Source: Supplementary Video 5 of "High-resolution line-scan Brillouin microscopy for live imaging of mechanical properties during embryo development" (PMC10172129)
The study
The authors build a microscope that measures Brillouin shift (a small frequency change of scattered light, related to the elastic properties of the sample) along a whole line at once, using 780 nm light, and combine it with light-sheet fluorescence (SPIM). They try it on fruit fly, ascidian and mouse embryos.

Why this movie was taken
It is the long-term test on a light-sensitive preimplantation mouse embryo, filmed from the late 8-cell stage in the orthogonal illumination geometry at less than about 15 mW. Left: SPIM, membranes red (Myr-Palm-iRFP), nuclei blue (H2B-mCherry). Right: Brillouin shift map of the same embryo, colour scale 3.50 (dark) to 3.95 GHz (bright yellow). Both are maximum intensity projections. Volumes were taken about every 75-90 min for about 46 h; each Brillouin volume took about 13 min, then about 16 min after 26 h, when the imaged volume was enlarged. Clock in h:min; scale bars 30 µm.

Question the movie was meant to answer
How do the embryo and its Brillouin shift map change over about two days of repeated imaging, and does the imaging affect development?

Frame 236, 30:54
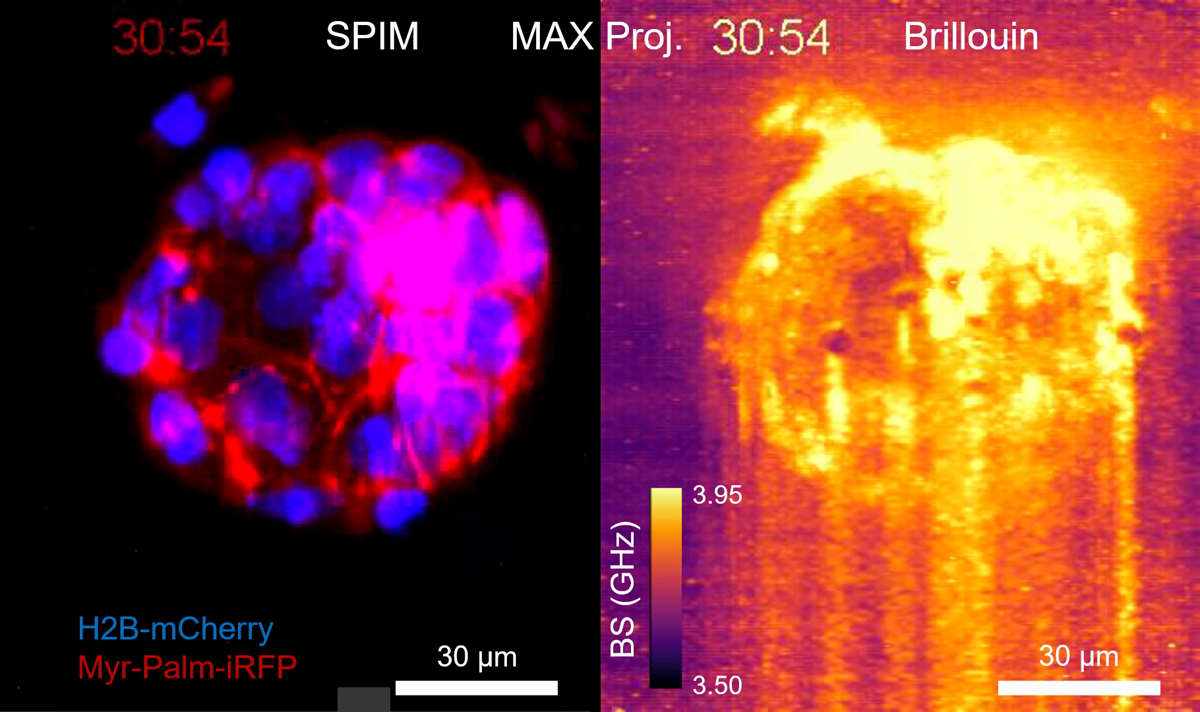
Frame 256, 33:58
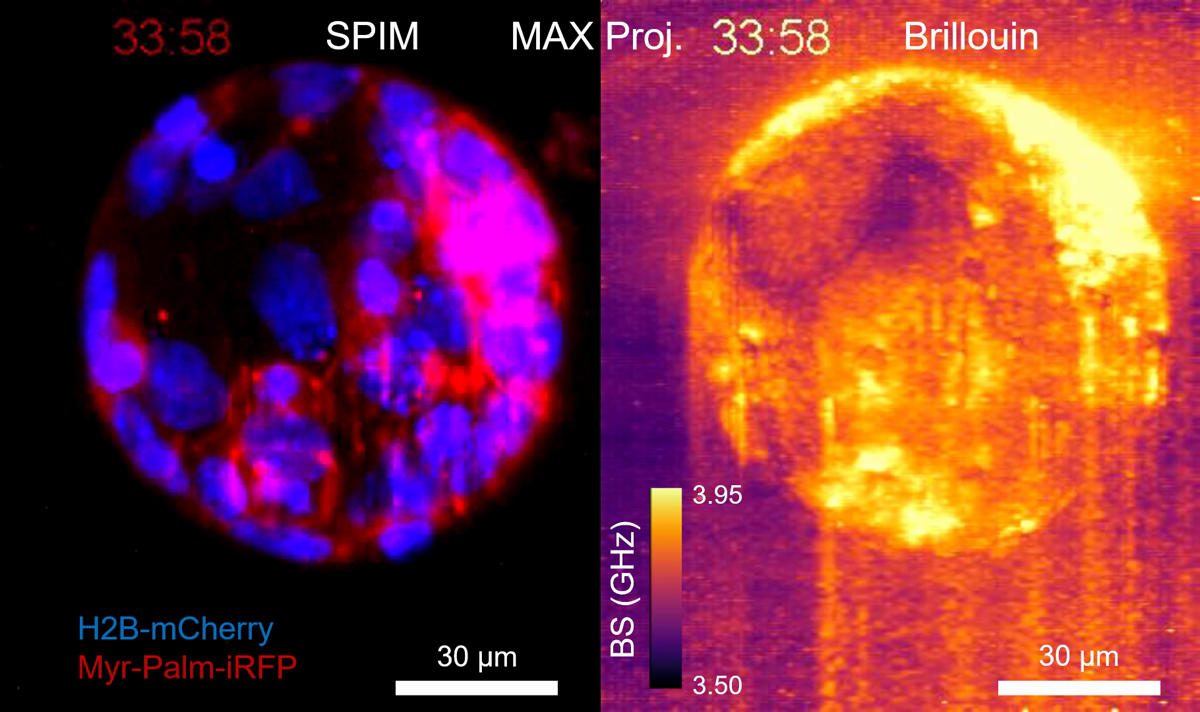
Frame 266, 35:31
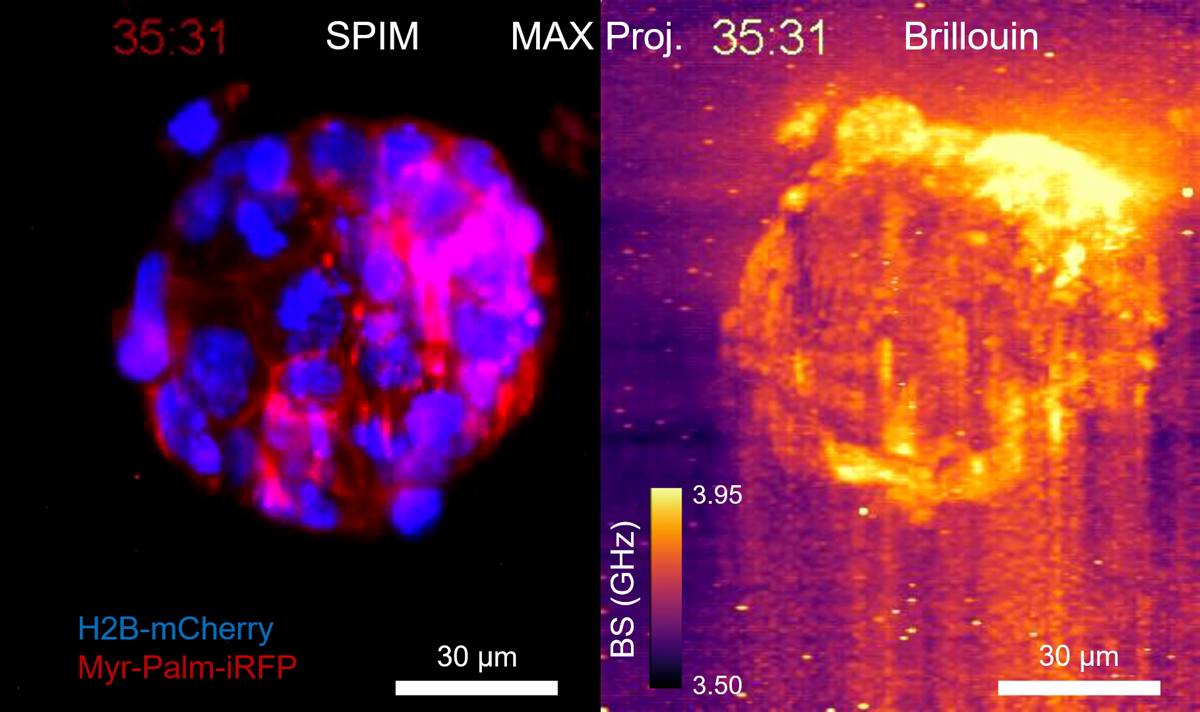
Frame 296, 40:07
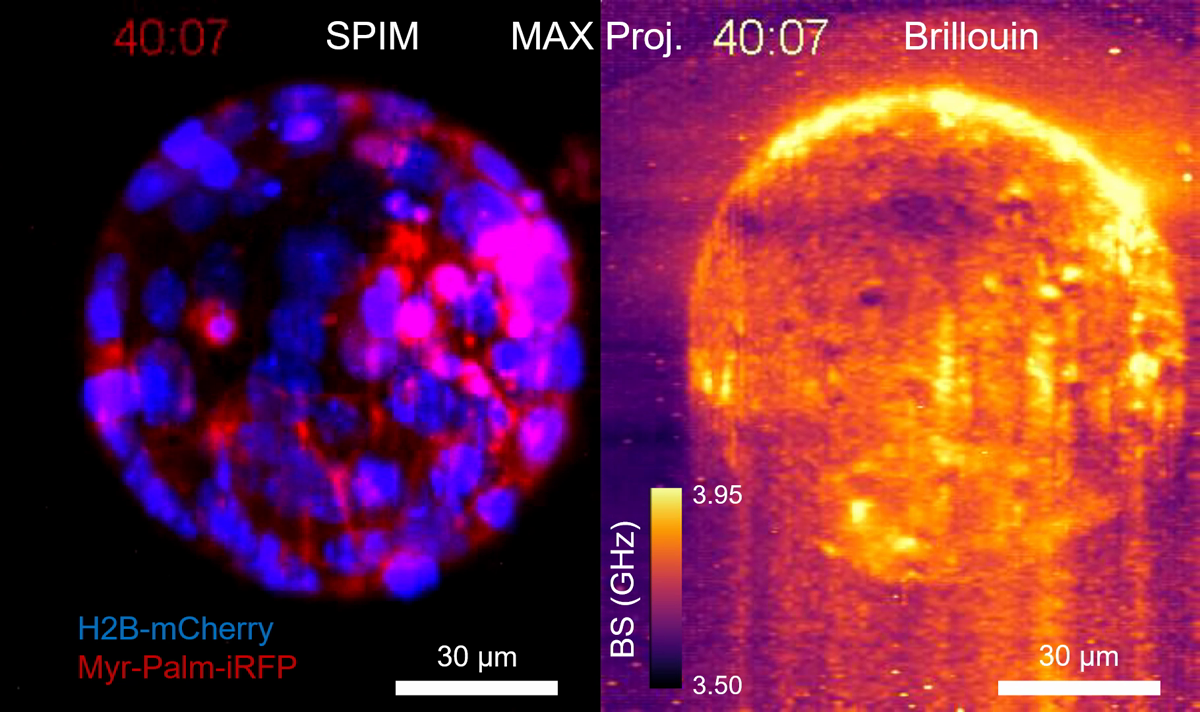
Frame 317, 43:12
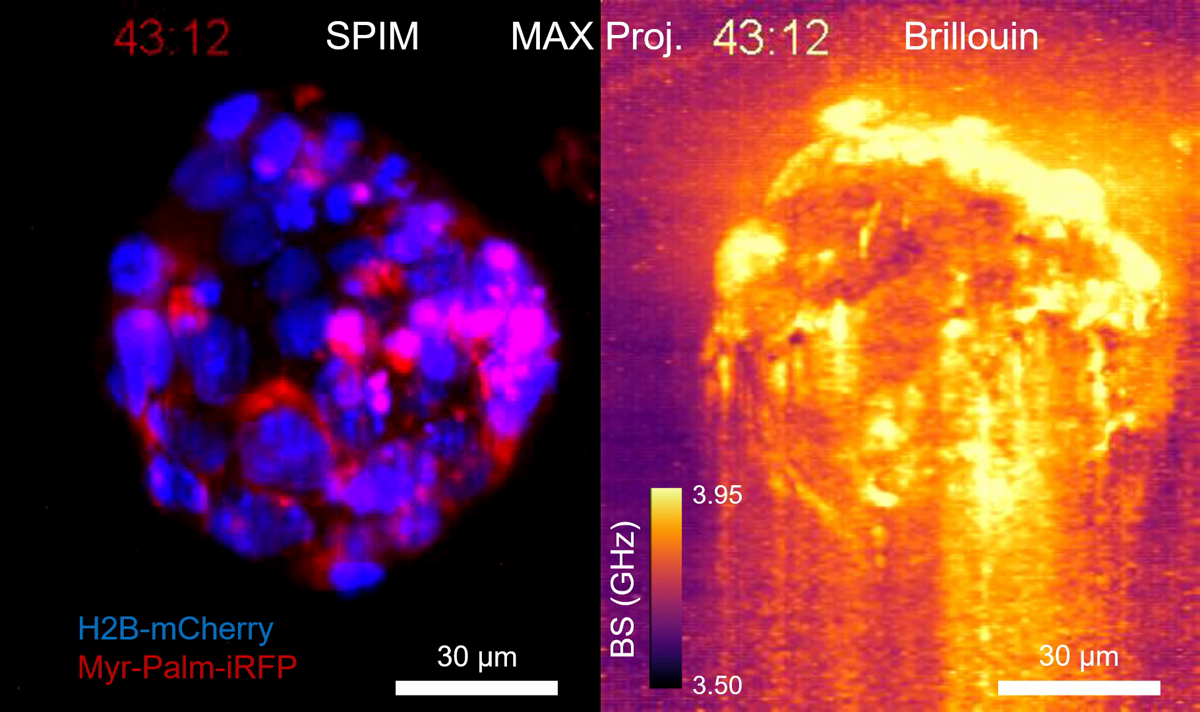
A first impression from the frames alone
One oversized membrane-outlined cell or compartment with a giant or multiple nucleus, possibly traceable to a rounded cell at 32:26. Seen: at 30:54 a nucleus here has a patchy Myr-Palm-iRFP outline. At 32:26 the outline is a ring about 20 µm wide around uneven chromatin. At 33:58 several nuclear bodies occupy the spot. From 40:07 to 46:16 a large outlined compartment holds nuclear signal up to about twice the width of its neighbours, lobed at the end, with a membrane bar at one corner. Earlier notes treat the ring and the compartment separately. Inference: one trophectoderm cell may have rounded, failed cytokinesis or fused, and become tetraploid or binucleate. Early mural giant-cell endoreduplication is a second option, and overlapping nuclei a third. Identity across the 35:31-38:35 gap is not proven.

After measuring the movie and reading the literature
A large outlined patch, probably several overlapping nuclei
Late in one movie a membrane outline about 23 by 32 µm on the wall of a mouse blastocyst seems to hold a giant or multiple nucleus, but by the end equal-sized areas elsewhere in the flattened picture hold just as much nuclear signal, and nothing shows that the outline belongs to the round cell seen earlier.

A blastocyst is a hollow ball whose outer cells, the trophectoderm, are seen face-on where the ball faces the camera. This movie flattens front and back walls into one picture. Whether one such cell became giant or multinucleate needs single planes, and these are not available: the paper's single-plane movie misses this wall. The evidence is one outline in one embryo.

The outlines are real. A ring about 23x25 µm is clear at 32:26. A later outline is present in 5 of 5 volumes from 40:07 to 46:16, shrinking to 19x23 µm when the embryo collapses and enlarging again. The nuclear signal inside has 1.4-2.1 times the area of the nucleus below it.

That comparison used a single neighbour. Against windows of the same size elsewhere on the cavity side, the content is ordinary at 43:12, 44:44 and 46:16: 29-53% hold as much nuclear area and 50-69% as much summed H2B. At 40:07 and 41:40 it is less ordinary: 4% and 13% reach its area, 24% and 29% its H2B sum. Overlap of walls is therefore a sufficient explanation late on, while the earlier excess remains in favour of something larger. By eye, one body within the 41:40 signal lies outside the ring at 43:12. The lobes of 49-87 µm2 do not settle the number of nuclei, because the same method split 4 of 12 clean nuclei. Nor does the lack of a strong membrane ridge between them, which is common among neighbouring segments.

The ring has its own reading. Its H2B brightens and condenses as the cell rounds, as in a cell entering mitosis. By the next volume two compact bodies lie 20 µm apart with boxes of membrane around them, and at 35:31 a membrane band lies below the upper nucleus. Mouse mural mitosis averages about 50 min, so division could fit within the 92 min gap. But a third nucleus lies between the bodies and their axis differs, so completed division is likely rather than shown. Outlines are faint at 37:03 and 38:35, so ring and compartment cannot be joined.

I put overlap in projection at about 62%, and one binucleate or tetraploid cell at about 23%. Cause and ploidy are untested. The passages and figure examined do not mention such a cell. If real, it would be a further case of a known kind: slippage was seen in 3 of 255 mouse trophectoderm divisions. The already acquired raw planes would decide it.

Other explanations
1. One binucleate or tetraploid trophectoderm cell, by failed cytokinesis, slippage or fusion (about 23%). For: one outline in 5 of 5 volumes, no clear inner membrane, projected H2B sum about 1.6-2.0 times one neighbour, high area at 40:07. Against: sums and areas from 43:12 on are typical for windows of that size; the ring may have become two boxed bodies; identity across 35:31-38:35 is unproven.

2. A large but ordinary mural cell with one lobed nucleus (about 8%). For: outline area follows expansion (333 to 676 µm2). Against: area at 40:07 is above most windows.

3. Early giant-cell endoreduplication (about 4%). For: late blastocyst, mural side. Against: lobed, not one smooth nucleus; PMC9425295 found that differentiation toward giant cells did not progress in vitro.

4. Dying or extruded material (about 3%). For: bright fragments nearby from 40:07. Against: the signal in the outline is dim and not pyknotic.

5. Splice or display artefact (negligible for the outline; 5 successive volumes).

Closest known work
Nearest: PMC7618924, opened at passages. Live light-sheet imaging of H2B in mouse and human blastocysts: mitotic slippage in 3 of 255 dividing mouse trophectoderm cells, presumed tetraploid; mural mitosis about 50 min; nuclear volume fluctuates with expansion and collapse. Same: H2B label, mouse late blastocyst, possible extra ploidy. Differs: divisions followed directly; here 92 min intervals in projection, one candidate. Left as new: nothing established; at most a membrane-labelled candidate followed for 6 h after 40:07.

PMC9425295, opened at passages: mural trophectoderm starts arresting mitosis from E4.0 and may begin endoreduplication from E4.5; did not progress in vitro.

PMC8096435, opened at passages: failed cytokinesis in maternal-zygotic Myh9 and Myh9;Myh10 mutants, up to single-celled embryos. Genetic and embryo-wide.

PMC10309589, opened at passages (abstract): many murine placental cell types are polyploid; later tissue.

PMC6284596, abstract only: induced tetraploidy in mouse parthenotes.

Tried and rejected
- Video 6 as a depth check: plane misses the wall.
- Membrane ridge between lobes, compared with all adjacent pairs: low scores too common to prove one cell.
- H2B sum against one neighbour: 1.6-2.0 times, but not unusual against many windows, and a projected maximum is not DNA content.
- Watershed lobes as proof of several nuclei: withdrawn; it split 4 of 12 clean nuclei.
- Unclipped clusters: merge with neighbours and change with threshold.
- Rim-to-core membrane score: own 0.92-1.14, not above other windows (45-70% as high), but this coarse ellipse score does not detect outlines visible by eye, so it counts neither way.
- Mitotic-bar control at 21:53: the first crop missed it; repeated, 67x30 px, about 11.4x5.1 µm. The 35:31 bar is narrower, so metaphase is only suggestive.
- Linking ring to compartment by position: similar, but neighbours are only about a cell away.

